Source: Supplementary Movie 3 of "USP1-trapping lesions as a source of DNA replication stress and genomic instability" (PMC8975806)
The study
The authors use human cell lines carrying different forms of USP1, an enzyme that removes ubiquitin from the replication factor PCNA, to ask how USP1 self-cleavage and activity affect DNA replication. Part of the work follows single HaloTag-USP1 molecules in living nuclei.

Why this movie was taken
It is the mock sample for the live single-molecule tracking. Live U2OS cells received the far-red dye JF646-Halo ligand, with the same incubation time as the other samples, but no HaloTag-USP1 construct. Two channels are shown side by side: left, the JF646 channel, where HaloTag-USP1 would be seen in the other samples; right, CFP (Cerulean)-PCNA, which marks the nucleus of a cell in S phase. Both channels were recorded simultaneously on one camera with inclined laser-sheet (HILO) illumination. The methods give 30 ms per frame for 1000 frames; this file has 50 frames, and its real frame interval is not stated. No clock or scale bar is mentioned.

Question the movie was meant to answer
What signal, if any, appears in the JF646 channel, and where is it relative to the PCNA-marked nucleus, when cells have the dye but no HaloTag protein?

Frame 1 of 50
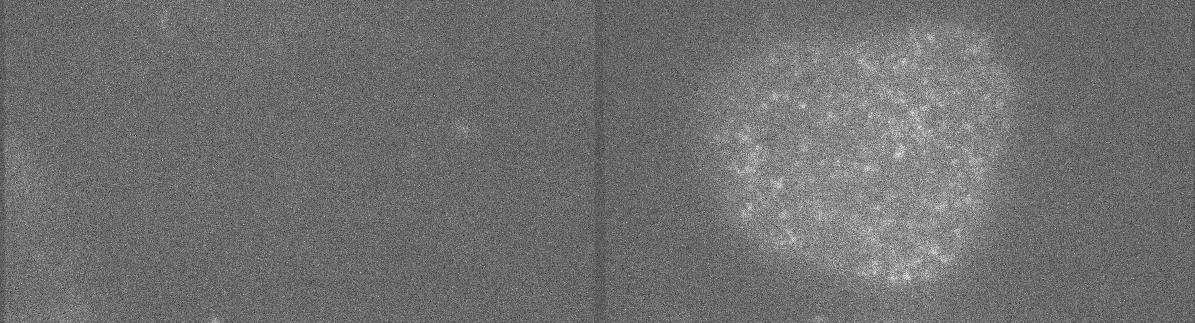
This is the nucleus of a living U2OS cell copying its DNA. PCNA, a ring-shaped trimer, encircles DNA at replication forks and holds polymerases on the template. Where many forks work close together, loaded rings gather into foci above the freely diffusing pool. When forks stall, PCNA can be ubiquitinated to recruit damage-tolerant polymerases, and USP1 removes that ubiquitin. In the companion samples, HaloTag-USP1 binds the JF646 ligand covalently, so single enzymes can be followed. This cell has the dye but no HaloTag construct, so any JF646-channel signal must come from unbound or nonspecifically retained ligand, or from cell or camera background.

The cell is in S phase: CFP-PCNA fills the nucleus and concentrates in well over a hundred small foci across the interior, with some along the nuclear edge. This fine, widespread pattern probably means early S phase, perhaps moving toward mid S, since late replication usually gives fewer, larger foci (PMC4725372).

The matching nuclear area in the JF646 channel is almost empty. The few faint spots lie outside the PCNA outline or at its edge, and a diffuse haze lies to one side, perhaps dye held in cytoplasm or a neighbouring cell. So far, replication sites show no evident dye retention; later frames will test whether brief nuclear spots appear.

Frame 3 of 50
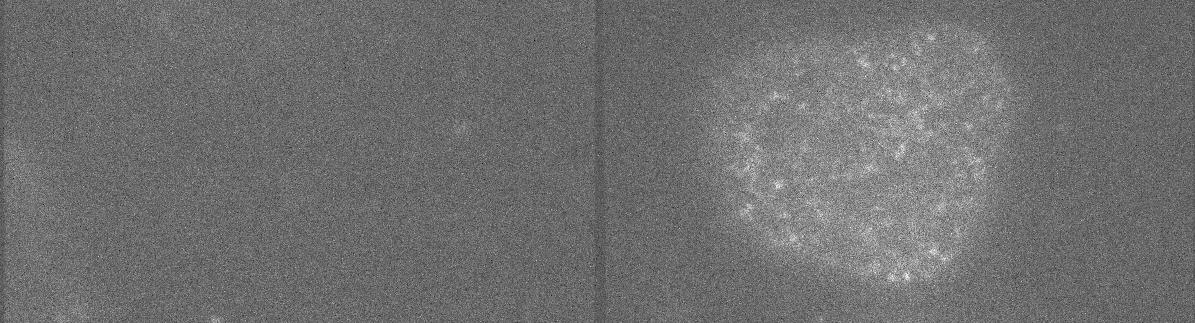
PCNA stays engaged at the same replication sites over this interval: the larger foci, including those along the nuclear edge, keep their places above the diffuse pool. In other mammalian cells, PCNA at foci shows little turnover, while free PCNA diffuses very quickly (PMC4725372). Stable foci in a hazy nucleus fit that picture. The central focus is elongated, probably because two neighbouring fork clusters, or one extended replication domain, lie too close together to separate clearly. Nothing suggests new origin firing.

The JF646 channel still shows no distinct spot within the nuclear area, so retained ligand is not accumulating visibly at replication sites. Outside the nucleus the faint spots persist, and the dimming of one of them is within the noise. Some have faint counterparts at matching positions in the PCNA channel, so autofluorescent cytoplasmic granules such as lysosomes are as plausible as trapped dye, though spectral bleed-through could also explain this.

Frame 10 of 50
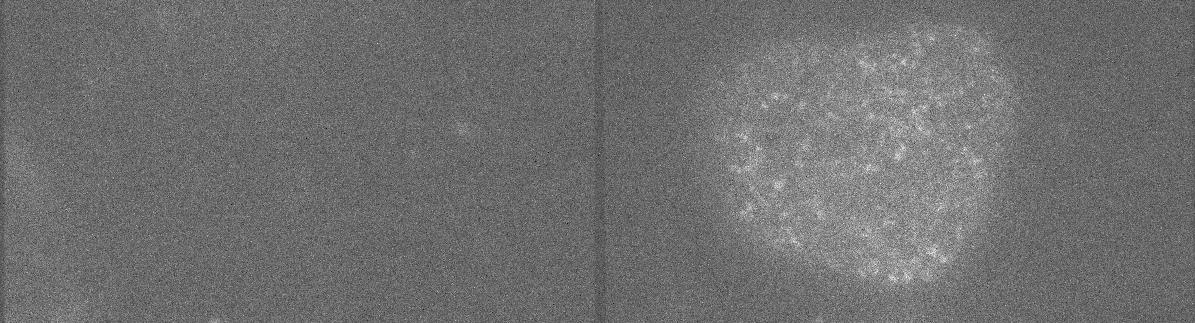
The replication machinery holds steady: PCNA foci keep their positions relative to one another, as expected if loaded rings stay with fork clusters embedded in slowly moving chromatin. Individual foci brighten and fade between frames without a trend, so I read no loading or unloading of PCNA. The central focus keeps its elongated shape at the same angle, and over these frames it resolves into two lobes, which supports two adjacent fork clusters or one extended domain.

In the JF646 channel, nothing marks the replication foci. Very faint patches at the upper nuclear edge are close to noise in any one frame but recur at the same places, so they are probably fixed sources in or against the nuclear rim, not a moving dye molecule. The clearest spot still sits just outside the nucleus, nearly motionless. Free dye would diffuse too fast to form such a spot, so its source is probably confined, such as a lysosome or trapped ligand. Its weak counterpart in the PCNA channel still favours autofluorescence or bleed-through. The haze beside the nucleus holds its brightness.

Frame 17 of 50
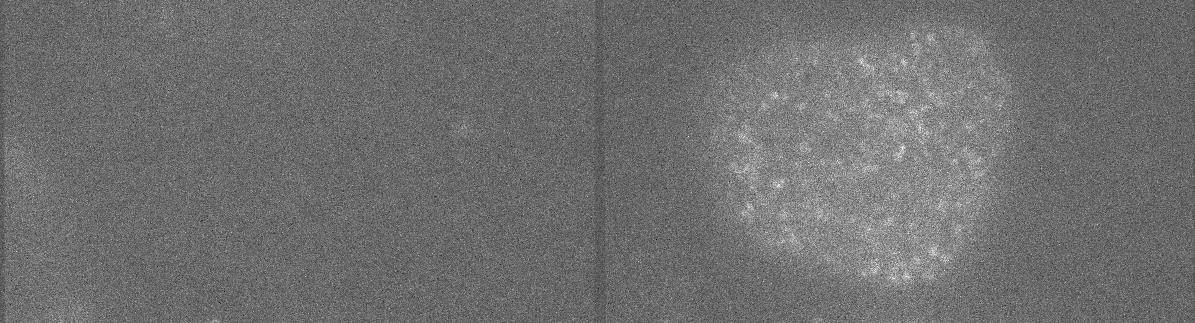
The replication sites hold their arrangement, so loaded PCNA probably remains on the same fork clusters, though steady foci cannot exclude exchange of individual rings. The central focus stays elongated, often two-lobed, across this interval. It probably reflects two adjacent fork clusters or one extended replication domain, too close together to separate fully by light microscopy. Its lobes neither merge nor move apart, so the chromatin beneath them shows little relative motion. Weaker foci flicker without a sustained trend, giving no evidence of origin firing or PCNA unloading.

The JF646 channel still shows no spot tracking with these foci. The faint patches at the upper nuclear edge are still at the same places. Such fixed sources fit perinuclear granules just over, under or beside the nucleus better than a dye molecule wandering inside it. The confined source outside the nucleus persists with its faint PCNA-channel counterpart, and the neighbouring haze is unchanged.

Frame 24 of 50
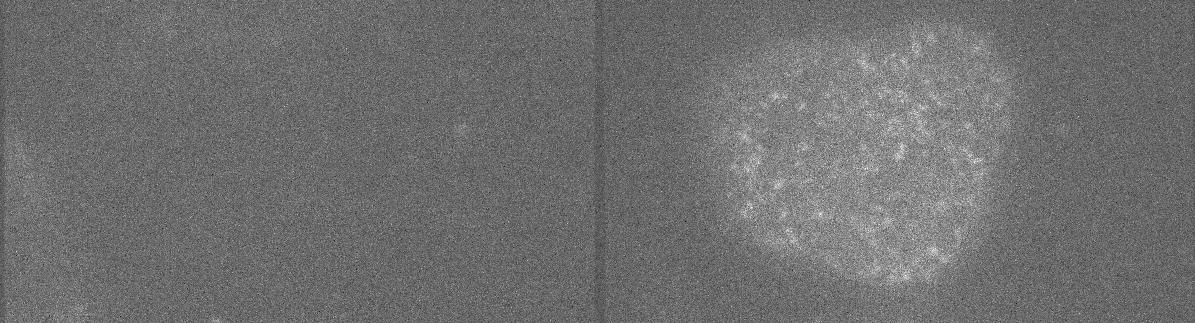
The replication sites did not visibly change: PCNA foci keep the same arrangement, the central focus remains elongated without splitting or fusing, and the differences in weaker foci are no larger than their frame-to-frame flicker. This stillness is expected even if the forks are moving. Human forks typically copy 1-2 kilobases per minute (PMC4829660), so seven frames would cover only about five base pairs at 30 ms each, or roughly a hundred if these 50 frames sample the full recording. Either distance is too small to resolve here, so stable foci show where PCNA is concentrated but not how fast DNA is being made.

In the JF646 channel, no distinct spot appears inside the PCNA-marked nucleus, and the faint sources along its upper edge stay in place. The confined source just outside the nucleus also stays in place. Its brightness wavers no more than the background noise, and it shows no clean single-step loss of the kind expected when one dye molecule bleaches. That fits a granule or several trapped dyes better than one ligand, though noise limits this reading.

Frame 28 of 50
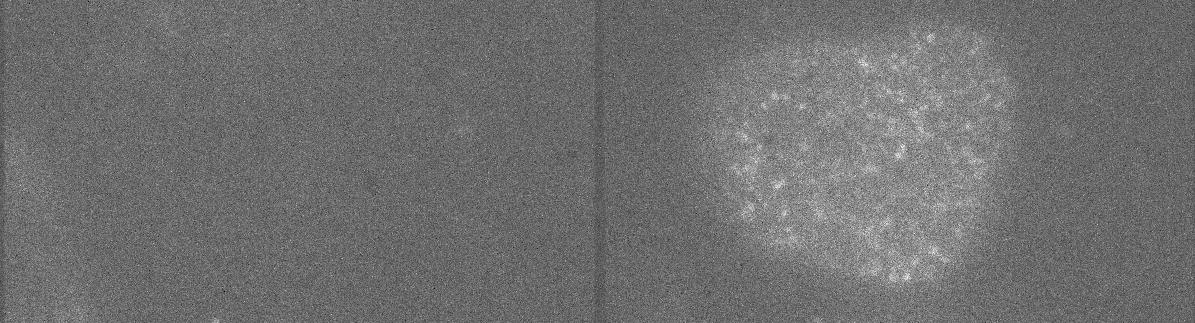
The nucleus shows no visible change: PCNA remains concentrated at the same replication sites. The central focus keeps its two-lobed form, and although the brighter lobe alternates between frames, this is within the flicker and does not show one fork cluster gaining PCNA from the other.

The JF646 channel still shows no distinct spot over these sites. The chemistry helps explain this. Human cells have no natural counterpart of HaloTag to capture the ligand covalently, and JF646-type dyes are known to favour a dim, closed form until HaloTag binding shifts them to the fluorescent form (PMC12595484). Any remaining free dye would also move fast enough to blur within an exposure. The empty nuclear interior therefore fits little nonspecific retention, though it cannot prove that no dye is present.

The confined source just outside the nucleus is fainter in the last frame but still detectable. One low frame is close to the noise, so this is not evidence of bleaching. The neighbouring haze persists.

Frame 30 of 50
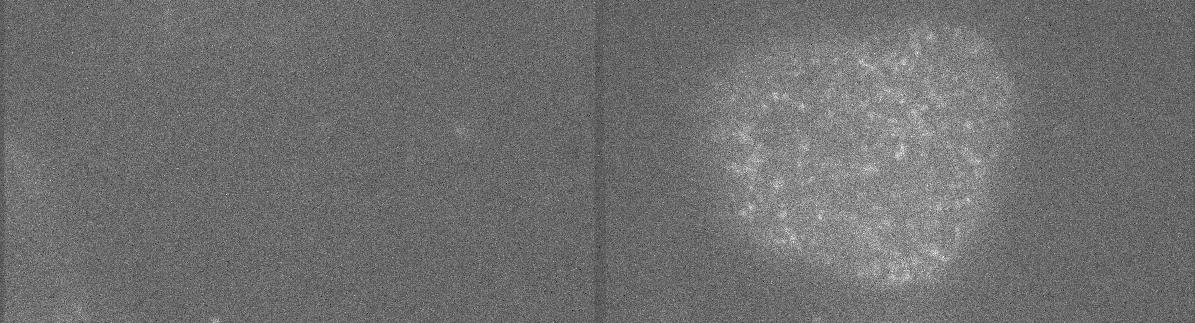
The replication sites hold through this short interval, with PCNA still concentrated in the same foci. The central focus keeps both lobes: the lower one dominates for a frame, then the two look about equal and joined, so the fork clusters probably stay side by side. A bright focus in the lower part of the nucleus, on the side away from the confined JF646 source, is dimmer at the end. One such dip is within the flicker and does not show PCNA unloading.

In the JF646 channel, the source outside the nucleus is back near its earlier brightness, so the preceding low frame was probably noise and not a bleaching step. Its PCNA-channel counterpart is faint but within its usual frame-to-frame spread, so it neither supports nor weakens bleed-through.

A very faint JF646 smudge appears within the nuclear area in the last frame only. It is no stronger than the brightest noise peak in other frames, so it should not be called a retained dye molecule, and the nuclear interior still shows no convincing spot.

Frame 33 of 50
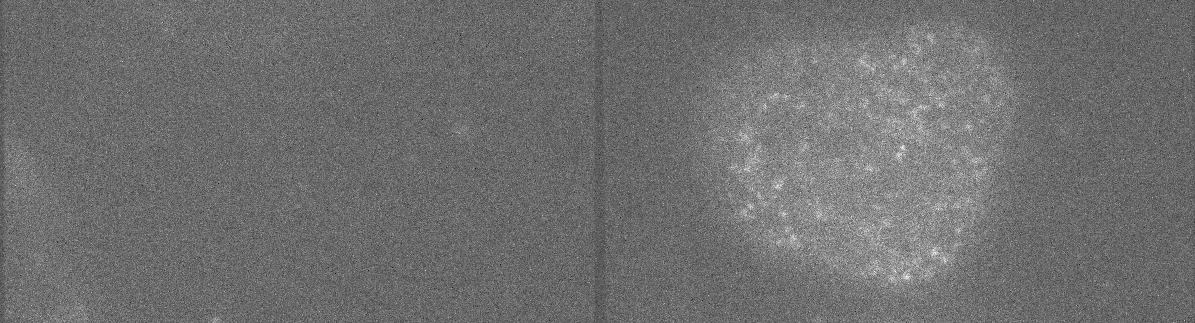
The same replication sites stay engaged, and PCNA shows no net gain or loss. The bright focus that dipped at the end of the last interval is back in the next frame and stays visible, which supports reading the dip as flicker rather than ring unloading. The central focus ends as two distinct lobes at nearly the same spacing as before, so the clearer gap probably reflects noise rather than fork clusters separating. Between the foci-rich zones, the lower central nucleus still holds diffuse PCNA but few bright foci. Chromatin there is probably not replicating now, or its forks lie out of focus.

In the JF646 channel, the faint nuclear smudge does not persist, so it gives no evidence of a retained dye molecule. The confined source outside the nucleus holds its place. Its small changes in brightness, and those of its weak PCNA-channel counterpart, are no larger than noise, so whether the two vary together cannot be judged and the source's origin remains open. The neighbouring haze persists.

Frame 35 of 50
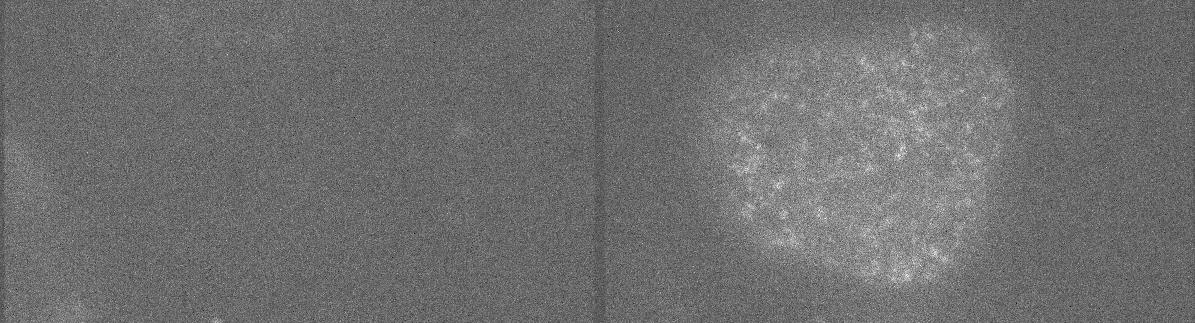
The replication sites did not visibly change, and PCNA stays concentrated over the same fork clusters. The central focus's two lobes, clearly separated at the start, look joined again in the next two frames with the lower one brighter. This supports reading the earlier gap as noise rather than as chromatin domains moving apart. A small focus between the central one and the nearby nuclear edge becomes fainter but leaves a trace in place. Several other foci also look softer at the end, so this is more likely flicker or a slight focus change than PCNA unloading from one site.

In the JF646 channel, no spot stands out inside the nucleus, while faint sources along its upper edge keep their positions. The confined source outside the nucleus stays in place, with its PCNA-channel counterpart just detectable. Its dimmer look at the end is within the noise and is not evidence of bleaching. Over these frames, dye without HaloTag again gives no convincing signal that could pass for USP1 at replication sites.

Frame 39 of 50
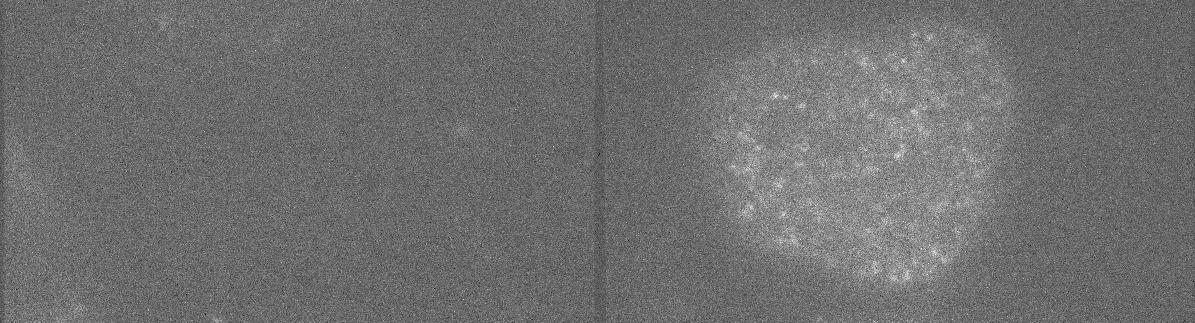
The replication sites remain occupied, with PCNA on the same fork clusters and the central focus still elongated. Its upper lobe, though, becomes clearly weaker in the last two frames while the lower one holds. Foci across the nucleus also lose several per cent of their contrast on average, although the diffuse PCNA barely changes and a pair of small foci near the upper nuclear edge looks sharper. This mixture could come from chromatin moving slightly through the thin light sheet, a small focus change, some bleaching of slowly exchanging PCNA, or noise. PCNA leaving one of the paired fork clusters is possible but not shown. New origin firing is not needed to explain the sharper pair, because a site already lay at each position.

In the JF646 channel, the confined source outside the nucleus stays in place with its faint PCNA-channel counterpart, which still allows an autofluorescent granule or bleed-through. The neighbouring haze is unchanged. Faint sources remain at the upper nuclear edge, but the nuclear interior shows no convincing JF646 spot.

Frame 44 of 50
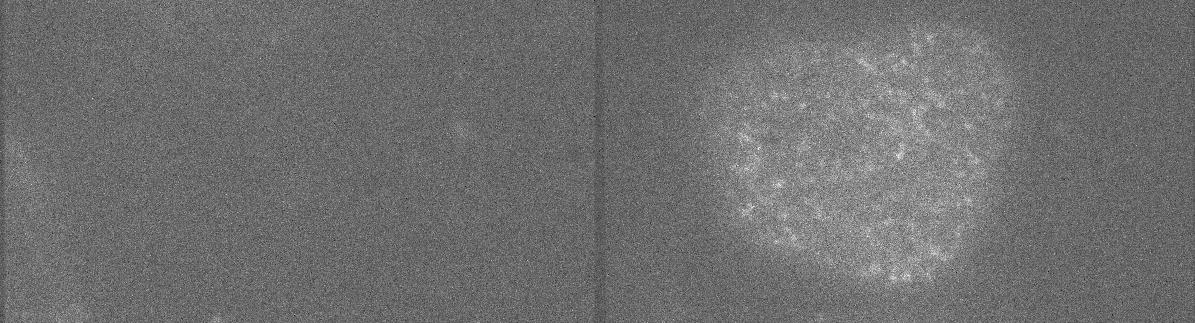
The cell keeps its replication sites occupied, but PCNA at one of them dims. A bright focus near the lower nuclear edge, at one end of a short streak, falls by about a third and stays low for the last four frames. The upper lobe of the central focus also averages below its earlier level, while its lower lobe does not. PCNA may be unloading there, but most other foci show no such loss, and slight motion of chromatin out of the thin light sheet, or bleaching, would look the same. The central focus keeps its place and angle. In other human cells, super-resolution imaging splits a conventional focus into about five smaller replication sites (PMC4829660), so such structures are probably close-packed fork clusters. A small pair toward the opposite side of the nucleus is dimmer in the last frame only, which does not show unloading.

The JF646 channel still lacks a convincing spot inside the nucleus. The confined source outside it persists with its faint PCNA-channel counterpart. Another extranuclear spot, beyond the upper nuclear edge, looks faint at the end, but within its noise. Visible dye-channel signal therefore remains outside the nucleus and along its edge.

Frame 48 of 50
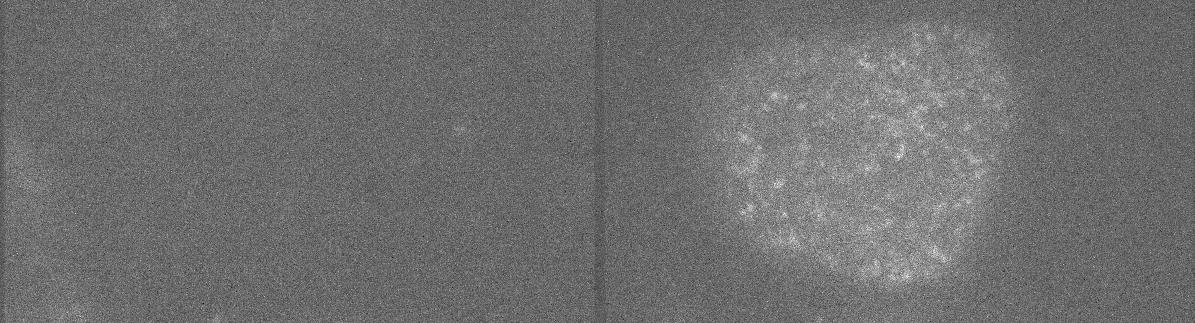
The cell keeps PCNA on the same replication sites, though not all at their earlier strength. The small pair that looked dim at the end of the last interval is clear again, so PCNA there was not unloaded. The streak near the lower nuclear edge keeps its place and angle, but its brighter end, apart from one stronger frame, stays dimmer than it was. The central focus weakens midway and then regains its elongated, two-lobed form, with the upper lobe still the weaker. Average focus contrast partly recovers. A partial, uneven recovery fits slight motion through the light sheet, with noise on top, better than rings leaving and reloading, but limited PCNA loss at the two weaker sites is not excluded.

In the JF646 channel, a faint spot beyond the upper nuclear edge is detectable again, so it had not bleached. The confined source beside the nucleus persists, with a barely visible PCNA-channel counterpart, so autofluorescence, bleed-through and trapped dye all remain possible. No spot stands out over the replication foci. Without HaloTag, this nucleus therefore shows no convincing signal resembling chromatin-bound USP1, although one field cannot exclude rare retained dye molecules.

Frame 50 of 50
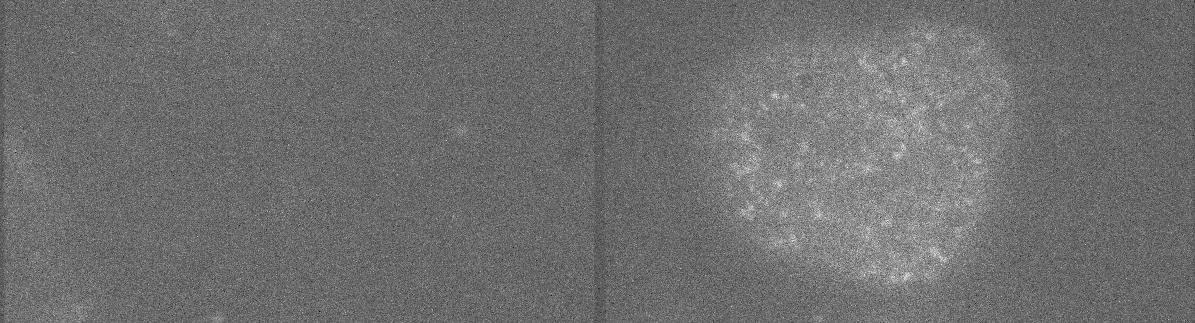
The cell ends the movie with PCNA still concentrated at the replication sites seen throughout. None has vanished and no new one is evident, but the focus near the lower nuclear edge and the upper lobe of the central focus remain about a fifth dimmer than in the first half. The central focus weakens and then shows two lobes again, the lower one brighter. That shape has kept its place and angle, so I still read it as neighbouring fork clusters, or one extended domain, held together in chromatin.

In the JF646 channel, the confined source beside the nucleus is still present, with a barely visible PCNA-channel counterpart. A second spot below the nucleus has a clearer counterpart, which again fits an autofluorescent granule or bleed-through, though trapped dye is not excluded. A faint speck outside the nucleus appears only in the last frame, too briefly to interpret.

The nucleus shows no convincing dye-channel spot at replication foci. In this cell, free ligand does not visibly mimic chromatin-bound HaloTag-USP1. The extranuclear signal means other samples' tracks are best confined to the PCNA-marked nucleus, and the faint fixed sources along its edge argue for leaving out the rim as well.

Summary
This U2OS cell is in S phase. PCNA rings encircle DNA at replication forks, and clustered forks appear as foci above a diffuse nuclear pool. The many small, scattered foci, around 200 in this optical section, suggest early or early-to-mid S phase. From frame 1 to frame 50, PCNA stayed at the same sites and the nucleus did not drift. Most focus changes were flicker, as when one dimmed at frame 30 and returned by frame 33. From about frame 38, however, the upper lobe of the central focus and a focus near the lower nuclear edge became about a fifth to a quarter dimmer and did not fully recover, while a few others brightened slightly. Chromatin shifting through the thin light sheet is the likeliest cause; bleaching or some PCNA unloading is possible. The central focus was elongated, often two-lobed, throughout.

This stability fits clusters held in slowly moving chromatin, but does not measure fork speed or exclude exchange of single rings. The frame interval is unstated: 50 frames span about 1.5 s at 30 ms, or about 30 s if they sample all 1000 frames, too short for much replication-pattern change.

Without HaloTag, JF646 had no covalent target. Its channel showed a few fixed spots outside the nucleus and along its edge, plus haze, while the nuclear interior stayed nearly empty.

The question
The JF646 channel shows weak signal outside the PCNA-marked nucleus and at its rim: a confined spot beside it, spots below and beyond its upper edge, and haze to one side that did not fade. Several fainter sources lie on or within a few pixels of the nuclear outline, mostly along the upper edge, and recur at the same places throughout. They may be granules over, under or beside the nucleus. The clearest extranuclear spots lost roughly 15-20% of their brightness over the movie, without a clean step, as a granule or several dyes bleaching slowly might.

No spot followed a replication focus, and no nuclear interior peak in any frame exceeded noise, including the smudge at frame 30. At the PCNA foci, the JF646 signal averaged over all frames is only about 1% of the PCNA contrast, which could be slight bleed-through. In the companion wild-type HaloTag-USP1 movie, by contrast, dozens of spots fill the nucleus in early frames.

For this cell, the movie clearly answers where visible signal lies. It answers only partly what that signal is, and one short, noisy field cannot give a rate of rare false nuclear detections.

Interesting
First, the central PCNA focus shows two lobes at a fixed angle from the first ten frames on, and only the upper lobe dims late. It may be adjacent fork clusters or one extended domain. I am confident of the elongation, less of two clusters. Super-resolution imaging of PCNA with pulse-labelled nascent DNA could separate them.

Second, the lower central nucleus has few bright foci but about as much diffuse PCNA as its surroundings. It may contain chromatin not replicating now, or forks out of focus; the undiminished diffuse pool gives no sign of a nucleolus. Another foci-poor area lies toward the nuclear side away from the confined JF646 source and holds less diffuse PCNA than the nucleus on its inner side, but the signal also falls off toward that edge. My confidence is low to moderate; z-stacks through S phase with a nucleolar marker and an EdU pulse would test it.

Third, some extranuclear JF646 spots have PCNA-channel counterparts, clearest below and beside the nucleus. Their brightness ratio differs between spots, which favours autofluorescent granules such as lysosomes, with variable dye, over a fixed bleed-through. I am confident of the match, but not of its cause. Unstained cells, cells without CFP-PCNA, one-laser-at-a-time excitation and a lysosomal marker would distinguish these.

